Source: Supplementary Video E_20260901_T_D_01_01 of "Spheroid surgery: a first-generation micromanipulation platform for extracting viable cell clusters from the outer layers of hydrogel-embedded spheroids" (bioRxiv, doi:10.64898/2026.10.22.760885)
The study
The authors embed tumour spheroids, compact balls of cultured cells, in a synthetic dextran-based hydrogel (TrueGel3D) and test whether a hand-steered glass micropipette can take cells from the outer layers under live viewing.

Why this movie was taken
It records one manipulation attempt. By the file code, the spheroid is T-47D (human breast cancer line), dated 1 September 2026, specimen 1, attempt 1. The view is a single panel of transmitted light (Dodt gradient contrast, 40x water-immersion objective), so grey levels show relief and not a marker; there is no fluorescence. The pipette is borosilicate glass filled with trypsin, an enzyme that loosens cell contacts; tips in the study were about 3.5 to 14 µm wide. The operator moves it and can switch its pressure between outflow and suction. No clock or scale bar is visible in the two frames seen, and the frame interval is not stated.

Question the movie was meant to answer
How do the cells at the edge of the spheroid, and the spheroid itself, respond to the micropipette?

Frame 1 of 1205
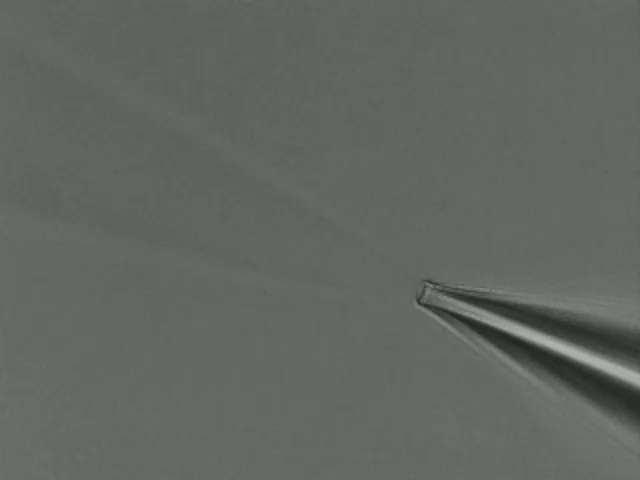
The system is a ball of T-47D cells, a luminal breast cancer line, held in a dextran hydrogel, but no cell or spheroid edge is in view yet. In other work, T-47D cells behave as cohesive epithelial cells: E-cadherin junctions, which need calcium and are tied to cortical actin, bind neighbours together, and matrix the cells secrete may add to the hold. Trypsin can cut the exposed parts of these adhesion proteins, while the dextran chains of the gel are polysaccharide and not its substrate. The experiment therefore sets enzymatic loosening plus suction against junction strength, cortical tension and confinement by the gel. An outer cell might deform and spring back, detach whole, pull neighbours along, or rupture.

At present the cells are not visibly being tested. The open glass tip is sharply focused in featureless surroundings, probably bath fluid or clear gel away from the spheroid. A faint fan widens ahead of the mouth, most likely trypsin solution flowing out under positive pressure and seen because its refractive index differs from the medium; an out-of-focus object or a disturbance in the gel could look similar. If it is outflow, cells in its path could meet enzyme and gentle pushing before the glass touches them.

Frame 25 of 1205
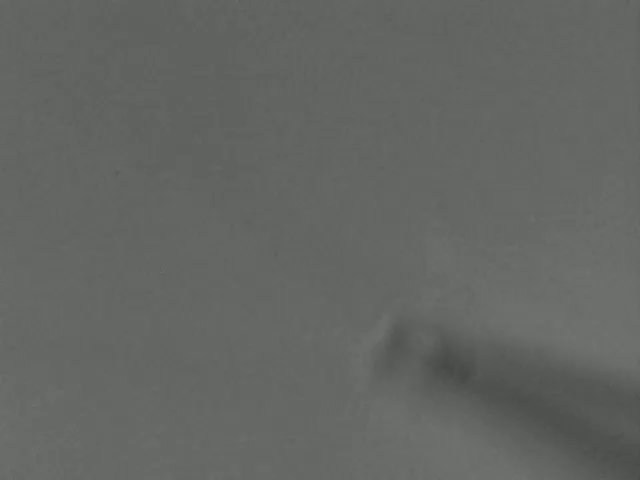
The T-47D cells are still out of view and untested; what changes is the pipette's ability to deliver enzyme or apply suction to them. A small particle lodges in the lumen just behind the mouth and holds its place, then more material collects on its shank side. Material stopping where the bore narrows and building up from behind fits debris or aggregated protein carried toward the tip by outflow. It is probably not a captured cell, since no cell was seen near the mouth and a cell drawn in by suction should enter from the front.

The fan persists after the first particle lodges but weakens as the second arrives. This supports the earlier outflow reading and suggests a partial clog, though lowered pressure would look similar. The tip then shifts and blurs as the pipette or focal plane moves, so the fan's final loss says little about flow. If the plug stays, the spheroid would receive less trypsin and weaker suction.

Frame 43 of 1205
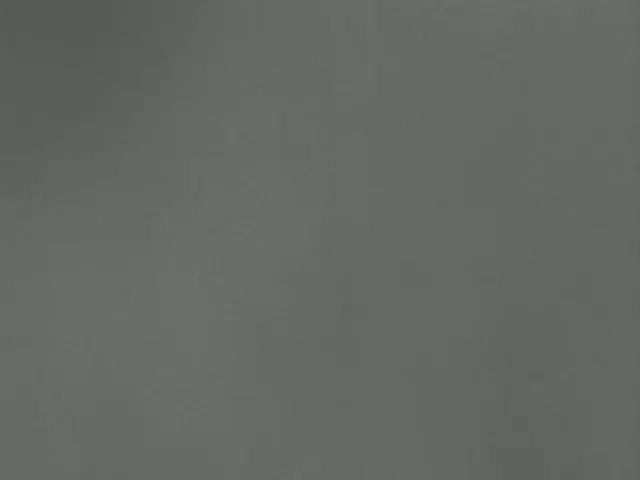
The T-47D cells still show no response, because no cell border or spheroid edge has come into focus. The pipette drops out of view soon after the last note, and broad shading then drifts across an otherwise empty field, which fits the operator refocusing or moving the stage in search of the spheroid. By the end a diffuse dark patch has entered one corner. It could be the spheroid far out of focus, since a thick, densely packed ball of cells bends and scatters light far more than a dilute gel, but a blurred pipette shank or uneven illumination would look much the same.

Whether trypsin is reaching the cells cannot be judged here. With the tip unseen, the suspected clog can be neither confirmed nor excluded, and any enzyme released at a distance would probably be diluted by the bath before reaching the outer cells' junctions.

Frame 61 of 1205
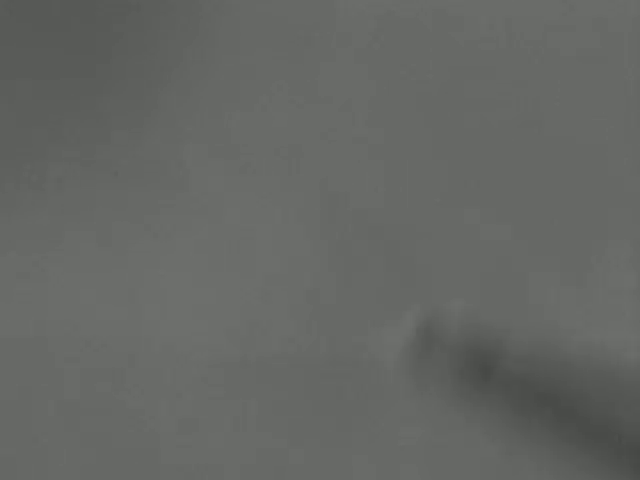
The T-47D cells still show no response, as no cell outline is in focus and nothing touches the diffuse dark patch. The patch holds nearly steady while the pipette abruptly re-enters, blurred, from the opposite side, so a pipette shank, which I considered earlier, is now an unlikely explanation for it. A spheroid lying out of focus becomes more likely, though uneven illumination is not excluded. The open end now points roughly toward the patch, but separated from it by a wide gap and probably at a different depth.

Two dark spots near the tip, one at the mouth and one just behind it, could be the material that lodged earlier. If so, the clog would still limit both trypsin delivery and suction, although blurred glass edges can look similar. No fan is visible ahead of the mouth, but this defocus could hide it, so whether enzyme is flowing remains unknown.

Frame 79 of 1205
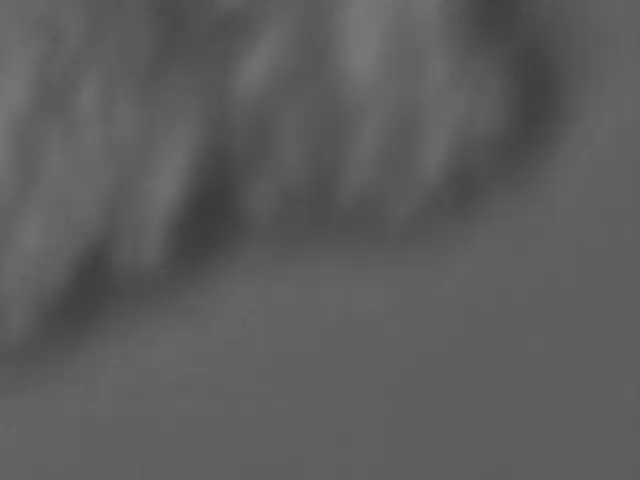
The T-47D spheroid finally comes into view, its outer cells forming one continuous, gently lobed margin against clear surroundings. Cohesion by junctions with cortical tension rounding each bulge would give such an edge, but single cell borders are not resolved. The parallel streaks inside are probably relief smeared by defocus or movement, not stretched cells. With no pipette in view, this is an apparently untouched starting state. The diffuse patch was probably this spheroid, although the field empties and the image tone changes just before it appears, so a cut is possible.

Before that, the pipette sharpens with material still packed near its mouth and the fan clearly restored ahead of it. This supports continued trypsin outflow past a partial plug, and it weakens my suggestion that the clog had cut flow substantially. The fan opened broadly toward the patch, but whether enzyme reached the outer cells at an effective concentration is unknown.

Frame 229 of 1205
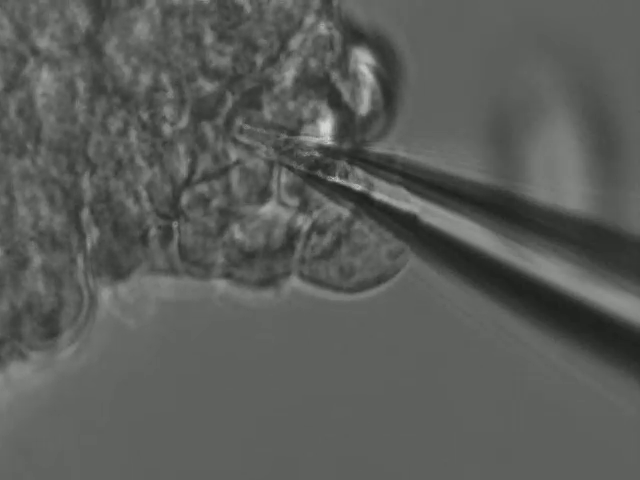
The outer T-47D cells are now being parted by the pipette, and none has come away. Before any contact, a separate granular oval body already lies beside the spheroid at another depth, so some loose material predates the probing. The tip waits just outside the margin, with a column of granules already packed behind its mouth; this plug therefore cannot be contents taken from these cells.

The tip then advances until it overlaps the layers behind the edge. A thin, rounded contour bulges across the shank, then no longer spans the glass: beneath the shank a pale, sparsely granular body takes on its own sharp border, while dark clefts and bright edges outline several neighbours. The glass probably acts as a wedge, while fluid leaving the tip may open the spaces between cells. Weakened junctions would let cortical tension round each cell.

Trypsin could contribute, but pushing alone might suffice, and refocusing accounts for some of the newly visible borders. The pale body may be a displaced edge cell, or one beginning to swell or bleb; rupture is not shown. Tip and cells are sharp together, which favours entry over the glass lying above them.

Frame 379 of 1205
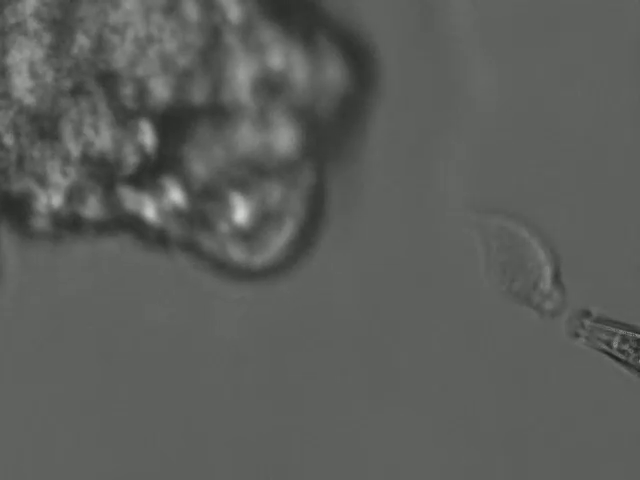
The spheroid has given up a small piece of its outer layer, roughly one cell in size, while its remaining cells stay together. The pale edge body keeps enlarging while the tip is still deep in the layers, and goes on as the tip works back toward the margin, becoming a smooth, sparsely granular dome about a quarter wider than before, though refocusing may add to this. Such a dome suggests a large bleb, where membrane lifts from weakened cortex, or osmotic swelling of a damaged cell.

The withdrawing tip then holds material still joined to the spheroid, and soon carries it free as a teardrop whose tail points back toward its origin. That tail fits a last adhesion or membrane tether stretched until it failed. The edge left behind is first drawn out into a matching point, then rounds off, as a tensed edge should once its load is released. Suction or sticking to the glass provided the grip, trypsin perhaps the weakening.

The piece leaves the mouth abruptly and at once looks broad, with a small knob facing the tip. Release may have let it relax or turn, and outflow may have pushed it off. Its later fading is mostly defocus; its viability is unknown. The granules in the lumen are the plug present before contact, so they are no evidence of aspirated cell contents. The clefts and rounded lobe show local damage, without general dispersal.

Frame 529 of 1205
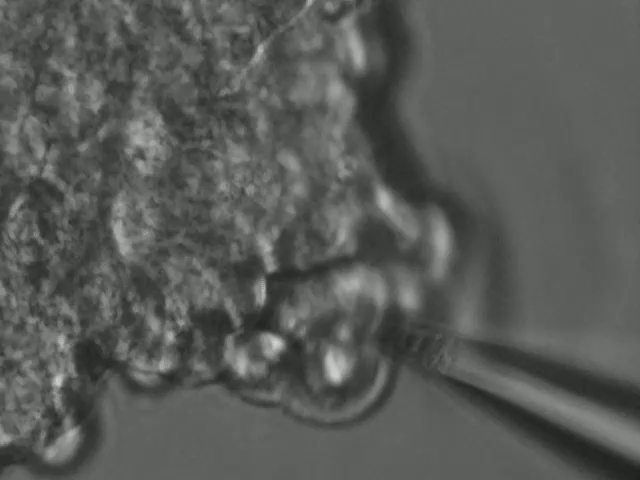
The damaged edge of the spheroid holds together after losing its piece, and the pipette has returned for another approach without visibly removing anything more. The dark cleft beside the rounded lobe keeps much the same course whenever it comes into focus, neither closing nor spreading inward. The local separation therefore persists, while the remaining adhesions still hold the lobe in place. Any trypsin effect is probably confined to superficial contacts, or too slow to show here.

The detached piece disappears while the tip is still in sharp view. Its gap from the mouth widens as it fades, so it probably drifted or was pushed out of focus; aspiration is unlikely, and its later fate is unknown.

The tip first returns beneath the lobe, then moves to the notch above it, with the same column of granules in its lumen. The lobe stays smoothly rounded, with no sign of being drawn into the mouth, so firm suction is not evident. A faint, blurred contour now bulges beyond the neighbouring protrusion; it could be a new bleb, but an out-of-focus cell or fluid leaving the tip would look similar.

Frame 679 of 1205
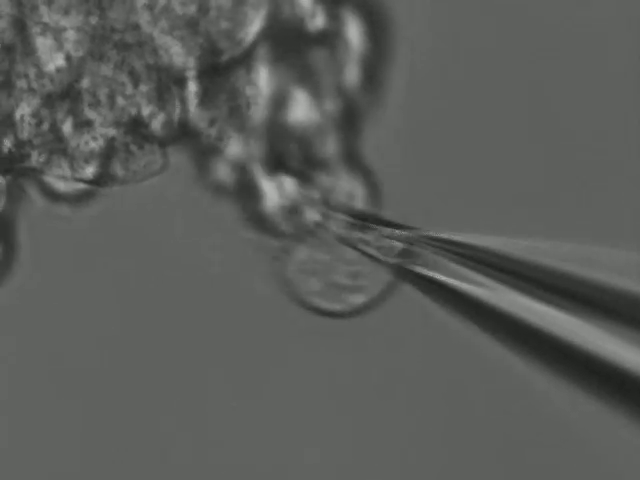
The T-47D spheroid yields locally to deeper probing, and its damaged edge is now being stretched. The tip wedges twice between the rounded lobe and the cells above it, the second time reaching the lobe's base, with the same granules in its lumen. The lobe remains in place, and a dark line along its upper border suggests its contacts there have parted. The older cleft does not visibly run inward, so deeper adhesions still hold.

As the tip backs out along the lobe, and before the view is moved, the lobe comes into focus as a pale, smooth, sparsely granular dome. It matches the dome raised during the first entry, so that cell probably stayed swollen or blebbed throughout, its bright core being an overlying cell or an effect of focus. The tip now holds material beside the dome.

Once the view has moved, the pull begins: the dome and a small rounded neighbour travel with the glass, and a neck of blurred cells is drawn out between them and the granular body. Remaining junctions are therefore passing the pull to neighbours. No cell has come free; suction or sticking to the glass could supply the grip.

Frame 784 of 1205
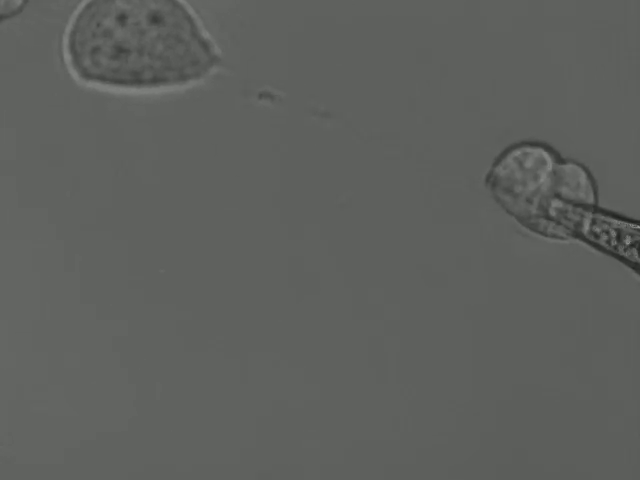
The spheroid gives up a short chain of outer cells, which then comes apart at its weakest contact. The pull first separates a spindle-shaped cell, the large pale body and a rounded cell at the pipette mouth, still joined in a row, so junctions within the chain outlast those to the spheroid. Separation is not quite complete: a faint strand still runs from the squarish former spindle cell back toward the spheroid. The neck seen earlier was probably this chain under tension. The spindle cell's change to a squarish form suggests elastic recoil, though it may have turned.

Next, the contact between the pale body and the tip-held cell fails. Both are left with points facing each other, linked by a faint thread that lengthens severalfold and carries dark beads. Meanwhile the squarish cell's contact with the pale body narrows to a corner. The thread may be a membrane tether, perhaps pearling, although secreted matrix or DNA strands could look similar.

The tip keeps its cell, with a second lobe that may be a neighbour or bleb. The lumen granules still end at about the same distance behind the mouth as before the first contact, so they give no evidence for aspirated cytoplasm; the grip could be suction or adhesion to the glass. The pale body's low contrast suggests swelling or leakage; its viability is unknown.

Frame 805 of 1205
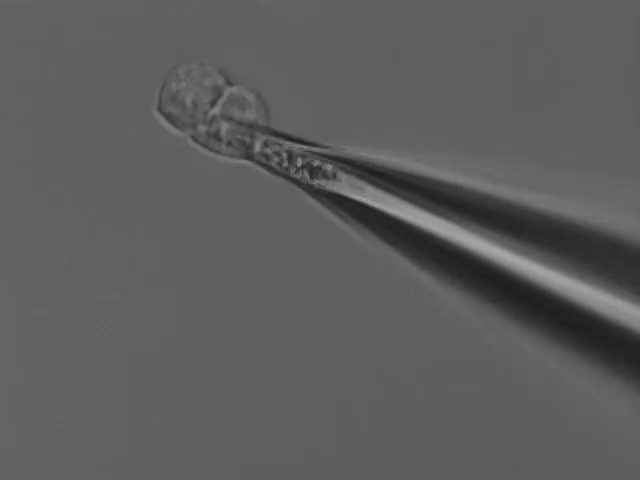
The tip-held cells stay attached to the pipette as they are drawn away, and the thread behind them is being stretched. Before the view moves, the pale body recedes from them and the spacing of the two main beads grows by about a fifth, so the thread is probably still anchored at both ends and under load. The tip-held cell's facing point becomes blunter, but this fits slight refocusing or a shift in its shape better than loss of the thread. Matching elongation between beads fits an elastic or extensible strand rather than debris drifting in fluid.

After a smeared shift, the pair returns in focus with both lobes still on the glass and the chain's other pieces out of view. The clearer border between them somewhat favours two adhering cells over a cell with a bleb, without excluding the latter. Grip through this movement fits suction, but cells sticking to or impaled on the glass would also hold; their bodies overlap the tip and remain outside the bore. Granules form the same short column with clear lumen behind it, so bulk aspiration is not evident. Intact outlines argue against gross collapse, but viability remains unknown.

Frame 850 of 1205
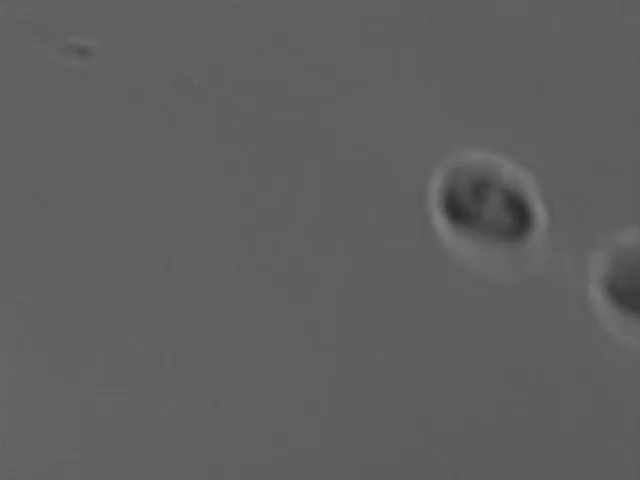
The tip-held pair comes apart at its shared junction, leaving one whole cell-sized body behind. This settles the earlier doubt: the two lobes were most likely two adhering cells, since a bleb would rarely pinch off as a rounded body with its own granular interior.

The cells first travel with the glass as a broad doublet, while two specks trailing behind in line with them are most likely the beads of the stretched thread. Their spacing grows by about half as the pair is drawn back, then holds, so the thread is pulled tighter before the pair fails. The contact then narrows to a waist, and by the end a clear gap separates the cells, with no thread resolved across it. As adhesion fails, cortical tension probably rounds both facing surfaces; trypsin may have weakened the junction.

The cell left behind is thus pulled from two sides, by the thread toward the spheroid and by its partner toward the pipette, which would load their junction. Its shared movement with the beads does not show that it settled on a surface. Outflow pushing it off is also possible. The partner is leaving view with the tip unseen, so its grip is unconfirmed. The dark interior and halo probably reflect defocus; the smooth outline argues against gross rupture, but not for viability.

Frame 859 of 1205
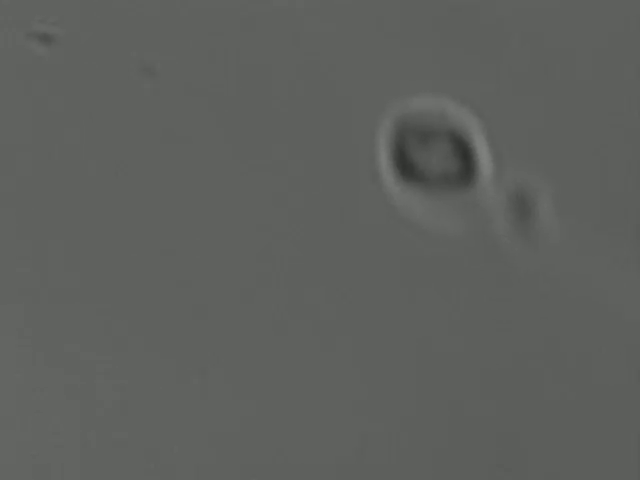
The released cell stays whole and rounded, now away from its neighbours, so it can hold its shape without their junctions, probably through cortical tension. With its partner gone it begins to move back toward the beads of the thread, closing that distance by about 7%. This is the direction in which a stretched strand would recoil, so the cell is probably still tethered on that side, although fluid movement could contribute.

Its outline softens and then sharpens again, while its granular dark interior becomes a dark rim around a paler centre; refocusing explains this better than swelling or leakage. The partner leaves view, so its attachment to the pipette remains unconfirmed.

A small, faint body then appears close beside the cell. It is much smaller than the partner was, and a dim streak seems to run back from it along the direction the partner left, so it is probably the pipette tip returning out of focus, though a cell fragment or a strand leading toward the partner is possible. The gap between it and the cell widens slightly, which argues against a bleb or suction. Viability is still untested.

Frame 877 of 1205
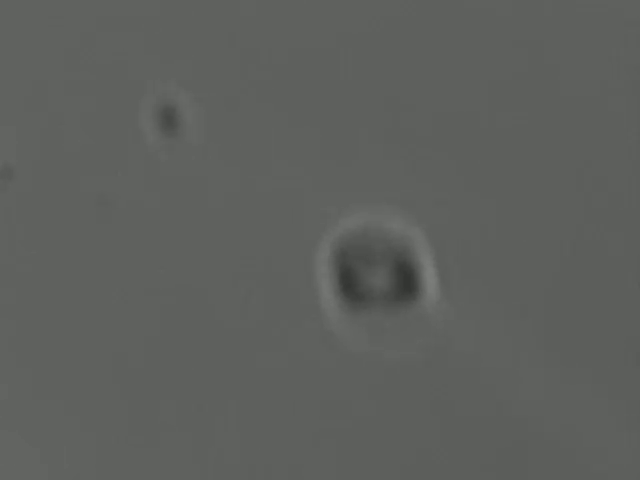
The released cell keeps its size and rounded outline while the probable pipette tip crosses its position, so the encounter leaves no visible dent, bleb or rupture. The small blurred body closes the gap, is lost over the cell, then emerges on the far side and travels on. The faint streak still trails back along the same line beyond the cell, which favours a pipette shank over a drifting cell fragment. Because the two overlap without deformation, the tip probably passes at a different depth, so this is little test of cell stiffness, trypsin or suction.

The cell creeps a further few per cent toward the beads, and the beads draw slightly closer to each other. Both changes continue the retraction that began before this body approached, so slow relaxation of a stretched strand explains them better than a nudge from outflow, though outflow in the same direction cannot be excluded. Changes in the cell's dark interior look like refocusing. No partner-sized body accompanies the tip, so that cell may have been lost, but the blur prevents certainty.

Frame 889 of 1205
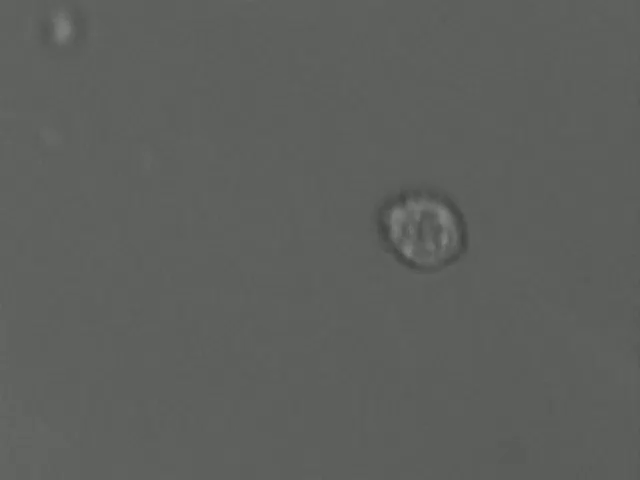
The released T-47D cell stays whole while the pipette draws away, and refocusing now gives a better view of its condition. Its outline is continuous and slightly oval, enclosing coarse granules that keep their arrangement over the last part of the interval, with no visible bleb or spreading contents. A cortex that still carries tension, under a membrane without a large tear, would hold this shape. The blunt corner, on the side facing the beads, may mark where the strand pulls or a lost junction. The earlier dark interior and wide halo were defocus: contrast first fades, then reverses, in both the cell and the small body.

That body, still probably the tip, moves farther from the cell, while cell and beads keep nearly the same spacing. The early retraction has therefore slowed almost to a halt, although the beads remain spread. Either the strand has lost most of its tension, or something on the far side, such as the gel or a strand toward the partner, still balances it. No partner cell is visible at the tip, and viability remains untested.

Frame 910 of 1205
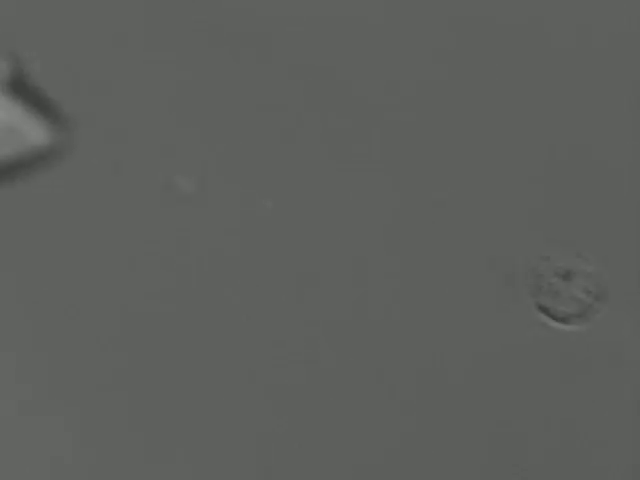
The released T-47D cell holds its shape while left alone, so it shows no delayed collapse after losing its neighbours. Until the last few frames its granules keep their arrangement, the blunt corner neither spreads into a bleb nor rounds off, and the outline stays the same size. This fits a tensed cortex inside a membrane without a large tear, though a dead cell could hold this form too. Its late fading to a thin partial rim accompanies a change of focus, so it is weak evidence for leakage.

The small body, probably the tip, leaves view first. While the view is steady, cell and beads draw together only very slightly. The view then moves quickly, and a much broader, tapered body enters beyond the beads, its point in line with them and with the cell. It is most likely the large pale body of the chain, still at the far end of the thread. The distance from its point to the cell is now about one and a half times what it was just after the thread formed, so the strand remains markedly stretched although no pipette is visibly pulling. Something on the cell's other side may be holding it, or the strand may relax slowly.

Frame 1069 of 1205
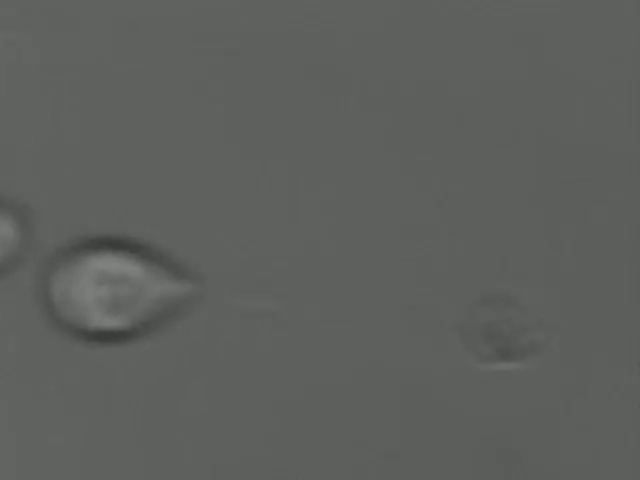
The stretched strand springs back, drawing the released cell and the teardrop-shaped pale body closer together. Within a few dozen frames at the start, the distance from the teardrop's point to the cell shrinks by about 40%, more than two cell diameters, and the bead spacing shrinks in step. Cell sizes do not change, so this is not magnification, and a different depth could explain only a small part. The strand thus behaves as an extensible, elastic link anchored at both ends. What freed it is not seen; release of a hold on the far side is likely. Afterwards the distance stays constant, so recoil is essentially complete.

While the view is briefly elsewhere, a small round body and a large blurred, cell-sized one lie beyond the released cell; the large one may be the lost partner.

In focus the pale body is a smooth teardrop with a continuous outline and evenly granular contents, which argues against gross leakage, though its large size still allows swelling. Its point faces the released cell and does not retract while the view is steady. Residual strand tension could resist cortical rounding, but slow relaxation or a damaged cortex would look similar. A faint strand also leads toward the squarish cell, now clearly separate.

The released cell keeps its round, granular form, and its final fading accompanies defocus. No pipette is recognisable, and viability remains untested.

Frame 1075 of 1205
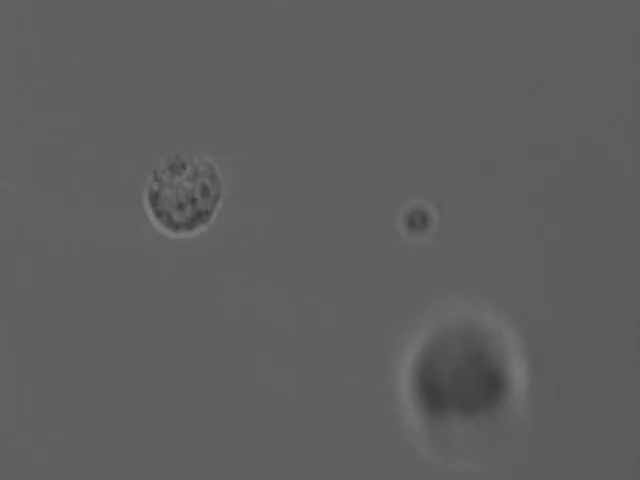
The released T-47D cell remains whole and rounded as the view moves along the pulled chain, so it still keeps its form without neighbours. Back in focus, it shows a nearly circular outline and coarse, sharply separate granules or vacuoles, with no bleb or spreading contents. Its fading in the last note was therefore defocus, not leakage. Cortical tension probably holds this shape, but granularity can also accompany stress, so viability remains untested.

The teardrop cell leaves view, while a faint strand segment still lies on the side facing it. This fits the strand that drew the two together, though its attachment to the cell is not resolved.

Beyond the cell, the small round body and the large blurred one return at nearly the spacing seen before, so neither is visibly being moved on its own. The small body may be a cell fragment or the tip end-on; the missing shank weakens the second reading. The large one could be the lost partner, enlarged by defocus, or another detached clump.

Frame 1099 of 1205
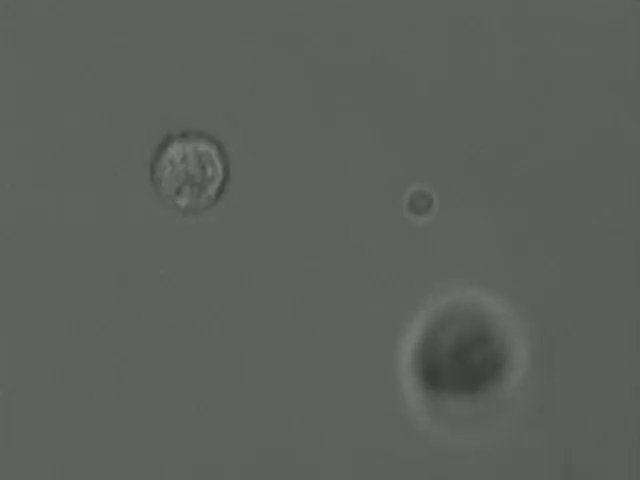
The large blurred body proves to be a single T-47D cell, close in size to the released one but at a different depth. As it sharpens, it shows a mostly continuous oval outline around coarse granules, so defocus had enlarged it and a clump is unlikely. It is probably the lost partner, left behind by the pipette, although its identity was not tracked continuously.

A small ragged projection stands on one side, not facing the released cell. It could be torn membrane or cortex where the glass held on or a junction failed, but a bleb or stuck debris could look similar. The rest of the outline argues against gross rupture, not for viability.

The released cell returns to its round, granular form with refocusing. All three bodies keep nearly fixed lateral spacing, so the gel or residual strands may be holding them, though still fluid would also allow this. The small body shows no shank at any focus, favouring a fragment over the tip.

